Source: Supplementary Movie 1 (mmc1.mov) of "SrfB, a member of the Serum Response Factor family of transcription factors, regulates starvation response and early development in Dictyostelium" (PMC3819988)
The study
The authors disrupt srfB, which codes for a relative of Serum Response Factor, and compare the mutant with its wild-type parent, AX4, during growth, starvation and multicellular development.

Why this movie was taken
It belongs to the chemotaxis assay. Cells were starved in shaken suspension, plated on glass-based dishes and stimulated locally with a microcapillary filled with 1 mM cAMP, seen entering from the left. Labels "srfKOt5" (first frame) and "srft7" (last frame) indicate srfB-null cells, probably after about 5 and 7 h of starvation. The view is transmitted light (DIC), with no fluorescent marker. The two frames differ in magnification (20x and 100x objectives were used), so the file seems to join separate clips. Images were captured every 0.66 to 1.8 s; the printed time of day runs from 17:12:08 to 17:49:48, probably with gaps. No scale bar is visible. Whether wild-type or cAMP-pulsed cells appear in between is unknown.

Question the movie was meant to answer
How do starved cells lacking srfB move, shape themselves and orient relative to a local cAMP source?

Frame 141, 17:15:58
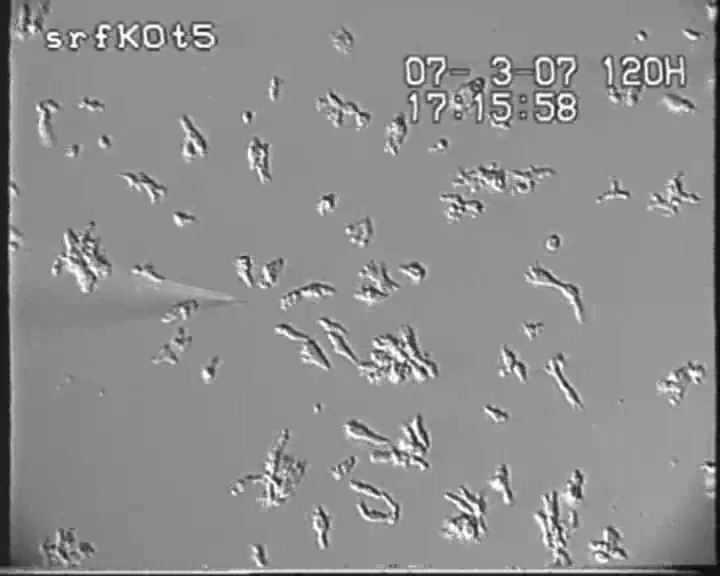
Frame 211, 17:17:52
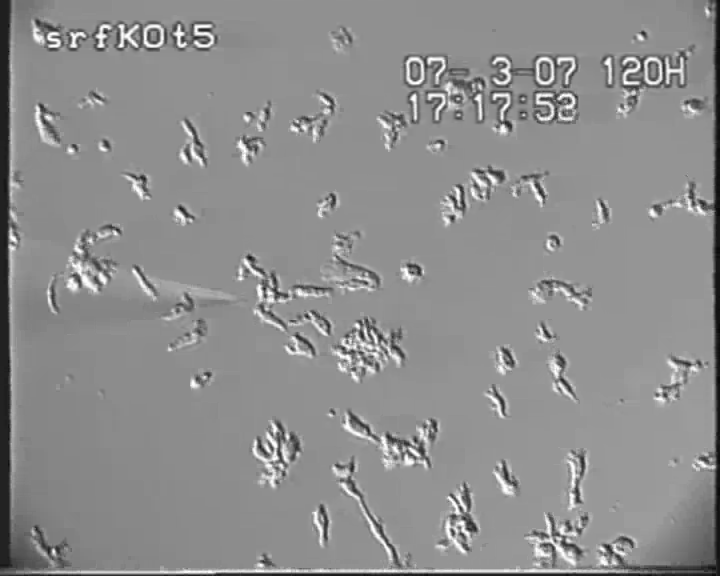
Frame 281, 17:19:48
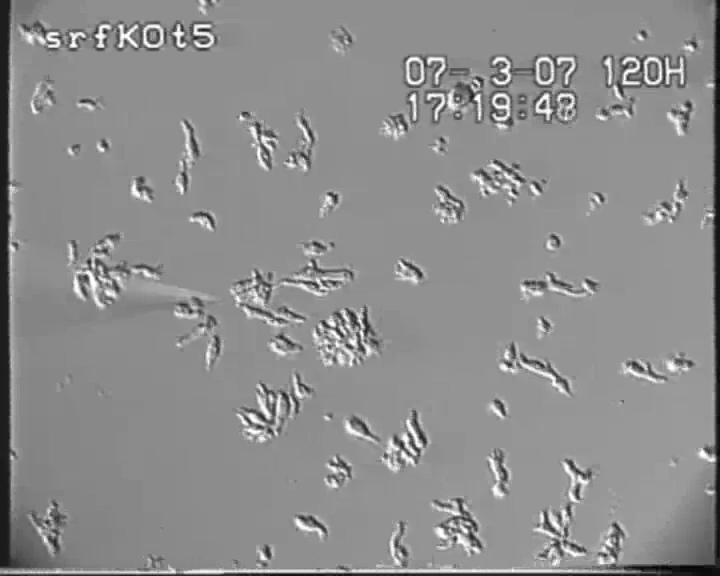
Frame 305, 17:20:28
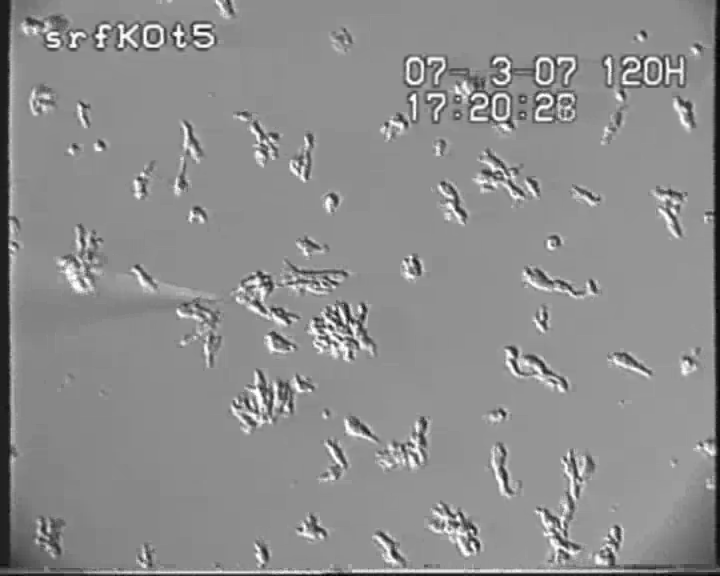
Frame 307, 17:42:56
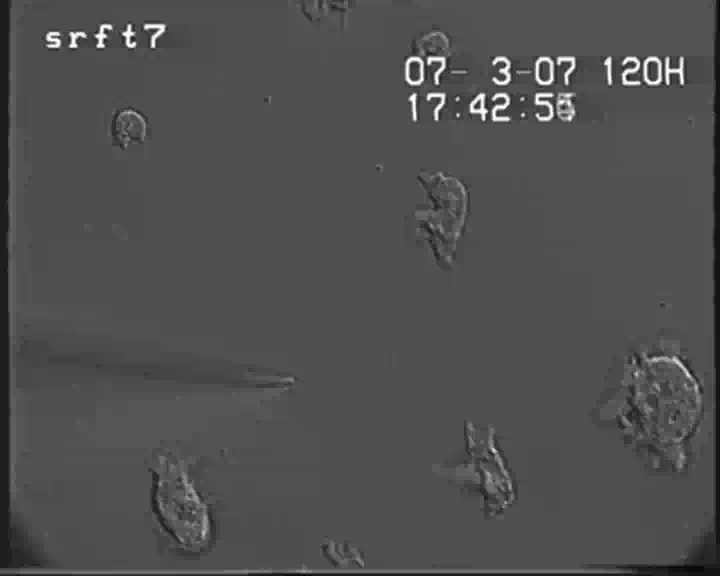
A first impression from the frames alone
Thin tethers recur in both clips; polarised cells often fail to release their rear or neighbour. Seen: one t5 cell stretches out of its clump toward the source by about frame 112. It then keeps a teardrop body on a narrow tail with almost no net advance to frame 303, over five minutes. A file thins to a strand before separating around frames 240-256. At t7 a strand between leader and follower lengthens through frames 527-559 without a visible break. Established: rear release needs myosin II contraction and loss of adhesion. Inference: fronts work, but detachment may be rate-limiting. If this is commoner than in AX4, it could be a specific srfB-linked defect (adhesion, myosin II or cytokinetic bridges) that a chemotaxis index alone would miss.

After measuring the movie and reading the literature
Stuck rears already reported; tethers not mutant-specific
In mutant amoebae one cell stays almost in place with a thin tail and two cell pairs draw out strands, but normal cells draw out similar strands that last at least as long, and the authors already reported that mutant cells stick to the glass by their rear.

Some needed tests could not be run or failed. Tether frequency was not measured, because the automatic counter missed visible cases. Adhesion to glass, membrane continuity and wild-type cells at t7 are untested.

Starved Dictyostelium cells crawl by extending a front and releasing the rear. The first reader proposed that srfB-null cells often fail to release their rear or a neighbour, from three events.

The shapes are largely there. One t5 teardrop cell barely advances over about five minutes. Is it leashed to the clump? Tail and clump are separate objects in 33 of 207 frames at a threshold that falsely broke 1 of 48 known strands. At the most lenient threshold, with no false breaks, only 7 of 207 are separate. So it seems detached at times, but a faint link is possible. Its tail is near-stationary, yet so are front and centroid; the measurements do not show that the rear in particular is anchored.

The file parts within about 50 seconds of thinning and is separate in 11 of 11 later frames: a release, not a failure. The t7 strand lengthens for about 62 s after the capillary was withdrawn, sometimes looks like two overlapping processes with a possible gap, and looks joined again at the end.

The one other movie, AX4 at t5, contains at least four similar strands. Three were followed for about 2.5, 3.8 and 3.6 min; one then snapped. They were hand-picked from one field. They show that tethers are not unique to the mutant, not that they are equally common. A tracking attempt found little net movement in 14 of 20 mutant and 9 of 18 AX4 tracks, with overlapping windows and heavy losses; I draw no strain difference from it.

The rear part of the interpretation is the authors' own finding: mutant cells 'stuck strongly to the substrate at the rear end'. Their Discussion calls it unexplained and new at that time, with ponticulin and cofilin 2 as a partial explanation (Fig. 10). Fig. 7A shows mutant tracks staying near the origin; Fig. 7B shows weaker EDTA-stable cell adhesion, although early EDTA-labile adhesion is higher. The paper does not, in what I read, describe the strands.

Nanotubes and retraction fibres are known in this species, so strands between parting cells are ordinary in kind.

Verdict: shapes partly confirmed; rear attachment supported mainly by the paper; a srfB-specific failure to release neighbours not supported. Only a matched measurement of release times would leave anything new.

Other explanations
1. Teardrop held by its neighbour through a thin or faint link: about 30%. For: touching or joined in most frames (200/207 at threshold 3). Against: gaps in 33/207 at threshold 5.
2. Teardrop not held at all, just advancing little: about 10%. For: front, centroid and tail are all near-stationary. Against: front extends about 10 px toward the source around 220-240 and comes back.
3. srfB-specific failure to release neighbours: about 7%. For: strands in both mutant clips; higher early EDTA-labile adhesion in the mutant. Against: AX4 strands, the file's release, and weaker EDTA-stable adhesion (Fig. 7B).
4. Unfinished cytokinesis bridges: about 4%. For: many multinucleate mutant cells (Fig. 9). Against: the strands appear between cells already in files.
5. Nanotubes with continuous membrane: about 5% for the t7 strand; known in this species; DIC cannot test it.
6. Codec artefact: may create or hide a link at 549-555; does not explain the teardrop's position over minutes. About 5%.

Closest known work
Nearest: PMC3819988 (opened; source): same movies and mutant, rear attachment to glass stated; differs in not describing strands. PMC13410376 (opened, passages): actin-rich Dictyostelium nanotubes, 10-90 um long, plausibly formed as touching cells part; differs in fluorescence evidence of membrane continuity and seeding in HL5 medium. PMC12887596 (opened, passages): retraction fibres and migrasomes, including aggregating cells; thin trailing fibres, no srfB. PMC4938087 (opened, passages): poly-lysine strengthens substrate adhesion, hinders migration and weakens cAMP relay; no strands in passages read. PMC3192770 (search abstract only): stretched actin at the rear binds myosin II. Left as new: nothing shown; only an unmeasured question of whether release times differ between strains.

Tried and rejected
Automatic bridge/tail counter: 0.74 bridges per frame in srfB-null t5, 3.44 in AX4 t5, but it marked capillary and borders and missed visible cases, so not used.
Width profiles: dominated by DIC halo; a straight line off a curved AX4 strand (frame 643) gave false zeros, so gaps there are supporting only.
Teardrop at threshold 9-12: false-break rate 6/48 and 12/48, so these counts are not relied on. The earlier tail-tip extreme-pixel estimate had y sd 3.1 px in 268-306; the averaged tip has 1.2.
Frames 296-304 in a check followed the wrong object.
Object tracking over 4 min, small objects only: net move under 10 px in 14/20 srfB-null tracks and 9/18 AX4 tracks. Windows overlap, so tracks are not independent; most objects were lost and survivors favour still ones; pixel scale unverified. It does not establish a strain difference, and shows AX4 objects that stay put too.

